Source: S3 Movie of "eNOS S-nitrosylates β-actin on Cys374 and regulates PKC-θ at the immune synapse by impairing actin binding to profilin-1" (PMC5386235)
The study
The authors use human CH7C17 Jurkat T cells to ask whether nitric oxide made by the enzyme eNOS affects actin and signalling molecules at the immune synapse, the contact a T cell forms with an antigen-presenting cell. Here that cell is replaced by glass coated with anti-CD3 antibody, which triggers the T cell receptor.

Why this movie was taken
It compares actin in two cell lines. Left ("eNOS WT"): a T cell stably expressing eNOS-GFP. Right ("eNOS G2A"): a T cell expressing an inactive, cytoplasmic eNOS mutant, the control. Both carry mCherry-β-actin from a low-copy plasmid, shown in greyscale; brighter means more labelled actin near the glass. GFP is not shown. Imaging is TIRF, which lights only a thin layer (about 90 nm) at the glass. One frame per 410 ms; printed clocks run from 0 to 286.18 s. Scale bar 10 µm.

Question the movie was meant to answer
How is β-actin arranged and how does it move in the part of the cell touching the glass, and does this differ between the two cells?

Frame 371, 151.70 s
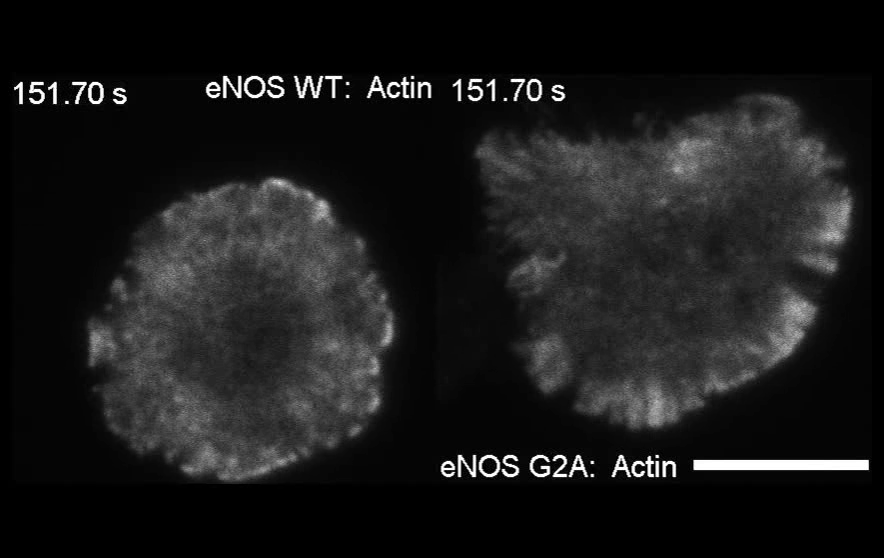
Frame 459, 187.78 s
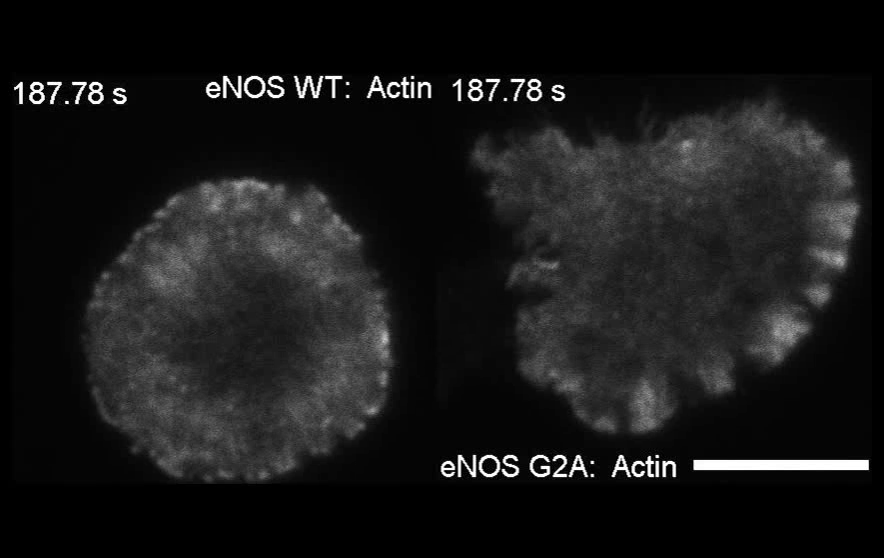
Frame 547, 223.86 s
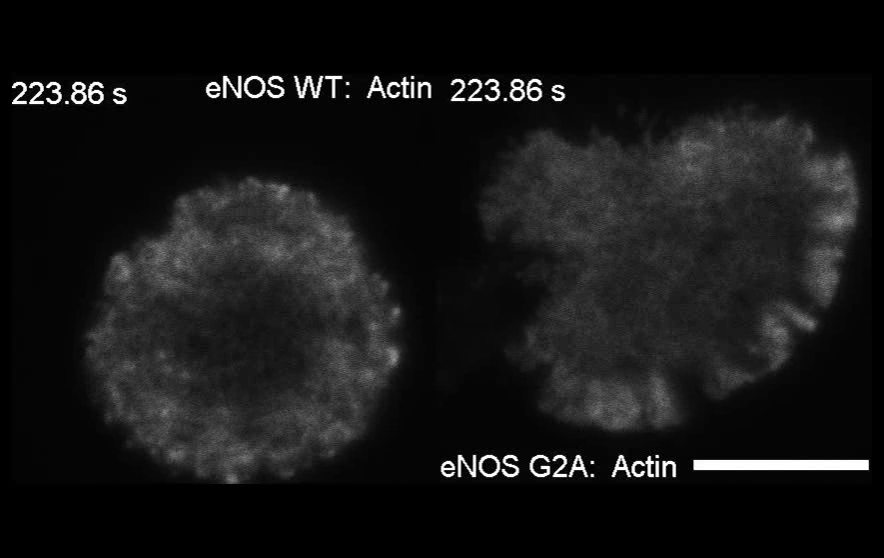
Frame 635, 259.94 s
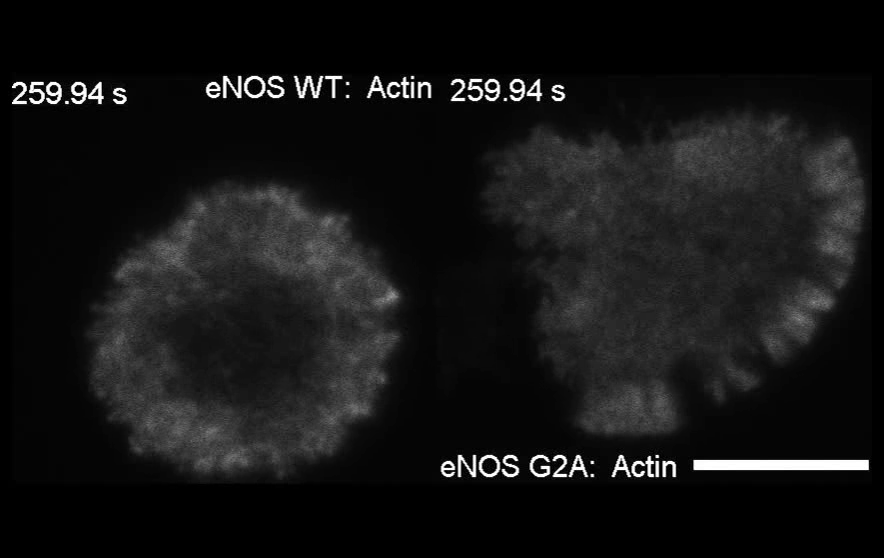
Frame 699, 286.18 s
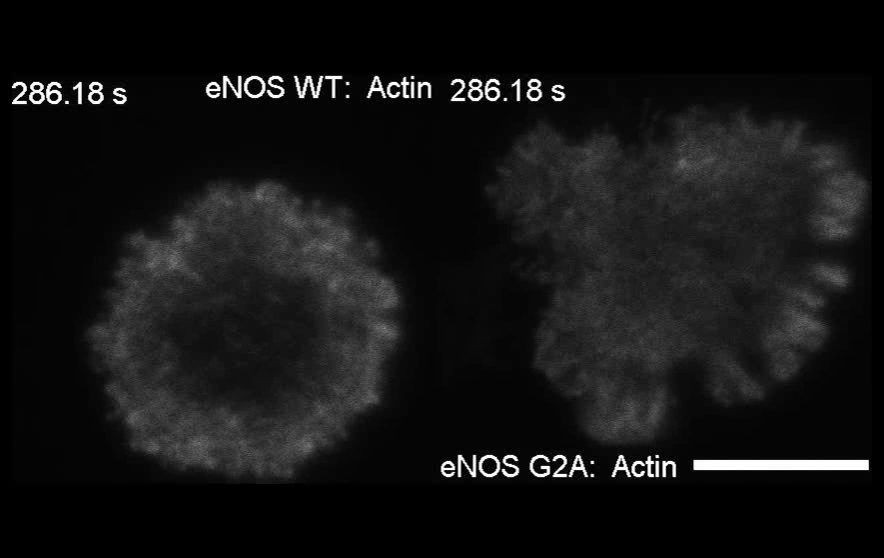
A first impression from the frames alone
Clearing border moves outward against inward actin flow after spreading stops. The dim centre widens from roughly 5 to 9 µm between about 140 and 286 s while contact width stays near 17-18 µm from about 152 s. The border therefore retreats outward at roughly 0.01-0.015 µm/s, although rim network moves inward at about 0.03 µm/s. If this is true clearing, disassembly must outrun supply and move outward as a front, separately from protrusion. The G2A cell, with a larger contact, forms no such centre.

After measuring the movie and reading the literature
Actin-poor centre widens despite inward actin flow
In the one T cell where this could be measured, the actin-poor middle of the contact grew outward by about 1 µm in radius while actin still flowed inward, and measured loss of actin near its border did not speed up, so a spreading wave of faster breakdown is not needed, though the cause is untested.

What is missing comes first. There is one TIRF actin cell per genotype, no membrane-height control and no perturbation, so the cause is untested.

On anti-CD3 glass, actin assembles at the rim, flows inward and is lost before reaching the middle. The first reader saw the actin-poor centre widen after spreading stopped and inferred an outward disassembly front.

The widening is real in this 1 cell but smaller than stated. Measured at the half-height of the radial step, the border radius goes from about 3.6 to 4.6 µm between 140 and 281 s with each of three centres; 8 of 10 sectors move outward, one is still and one moves inward. The stated 5 to 9 µm matches a half-brightness contour, which also counts deepening of the centre. Contact diameter peaked near 18 µm, then fell slightly.

Actin moves inward at 0.013-0.021 µm/s at r=4.25 µm after 130 s, though velocities inside about 4.5 µm depend on lag and barely beat the azimuthal null. So the two motions are opposed, as the reader said. The front does not follow: net loss per unit actin in the border zone fell from 0.0155 to 0.0103 per second across the window, where an accelerating front would raise it. With filament half-lives near 6.5 s in this system, the border is a balance point. One measurement favours the front: at 6-7 µm net gain turned to net loss, although the rim was moving away from that radius.

Falling rim supply is my best reading, at about even odds. For it: flux fell in 8 of 10 sectors, and the G2A cell, without a deepening centre, kept fast flow. Against it: much of the fall came before the drift, supply was flat after 190 s while the border still moved, and inner flow rose late. The sector correlation was significant in 1 of 4 versions, and my forward model was fragile.

Membrane lift remains possible: PKC-θ dims centrally in another eNOS cell, while this cell's eNOS-GFP still is mostly filled.

G2A and parental example cells have actin-poor centres at 15 min, so the difference here cannot be assigned to eNOS. The paper already reports central clearance with slower flow and shows this cell's enlarging centre in Fig 4D. What is left is a measured border drift in one cell; the nearest opened paper, PMC4956410, describes the same zone and flow.

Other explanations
(1) Membrane lift or exclusion by nucleus/organelles (about 25%). For: PKC-θ also dims centrally in another eNOS cell (1 of 1). Against: the eNOS-GFP still of this actin cell is filled across the footprint except a small dark spot, but its time and mode are unstated. No height control exists.

(2) Outward-moving front of accelerated disassembly (about 15%). For: at r=6-7 µm net source went from slight gain (+0.003/s, 60-130 s) to loss (-0.018, -0.028, -0.024 /s uncorrected; same pattern corrected), so the zone of net loss did extend outward; this may be just the rim moving away from that radius. Against: loss at the border zone itself fell and did so with bleaching rates 0 and 0.0025/s at 4-5 µm (smaller fall at 3-4 µm). Published filament half-life of 6.5 s means the border need not be material.

(3) Bleaching/threshold artefact as the whole cause (about 5%): inflates the size, but half-height moves.

(4) Centroid or asymmetry (about 5%): three centres agree, 2 of 10 sectors do not move outward.

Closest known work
Nearest: PMC5386235 (source, opened passages) and PMC4956410 (opened passages; Hartzell 2016). Hartzell: Jurkat on anti-CD3 glass, TIRF, actin-depleted zone with inward flow falling from about 100 nm/s to near 0 at its border; photoactivated actin half-life about 6.5 s. Same: system, zone, flow, turnover. Differs: describes the actin ring contracting inward; no outward drift in passages read. Left as new: the measured outward drift of the border (about 1 µm, 1 cell). PMC4448150 (opened passages; Ritter 2015): central depletion within 1 min in CTLs with rearward flow continuing. PMC12936205 (opened passages): outward actin waves in primary T cells, missing in Jurkat. PMC6898998 (opened passages): Jurkat lamellipodium/lamellum; no border drift seen. PMC12517506, PMC3281045: search abstracts only, lamellipodial assembly/disassembly balance.

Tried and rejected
Fixed-intensity border: moves with bleaching. Forward advection-loss model: fragile, pile-up at the centre with longer-lag velocities. Sector correlation of border shift with supply loss: 1 of 4 versions reached p=0.03, uncorrected. Azimuthal null: clearly below radial in the ring at long distance from centre, but nearly equal inside about 4.5 µm, so inner velocities are weak. G2A flow 1.5-2.5 µm inside the edge before 130 s is unreliable because that cell was still moving outward. S9 side view unusable. Outward waves: reported missing in Jurkat.

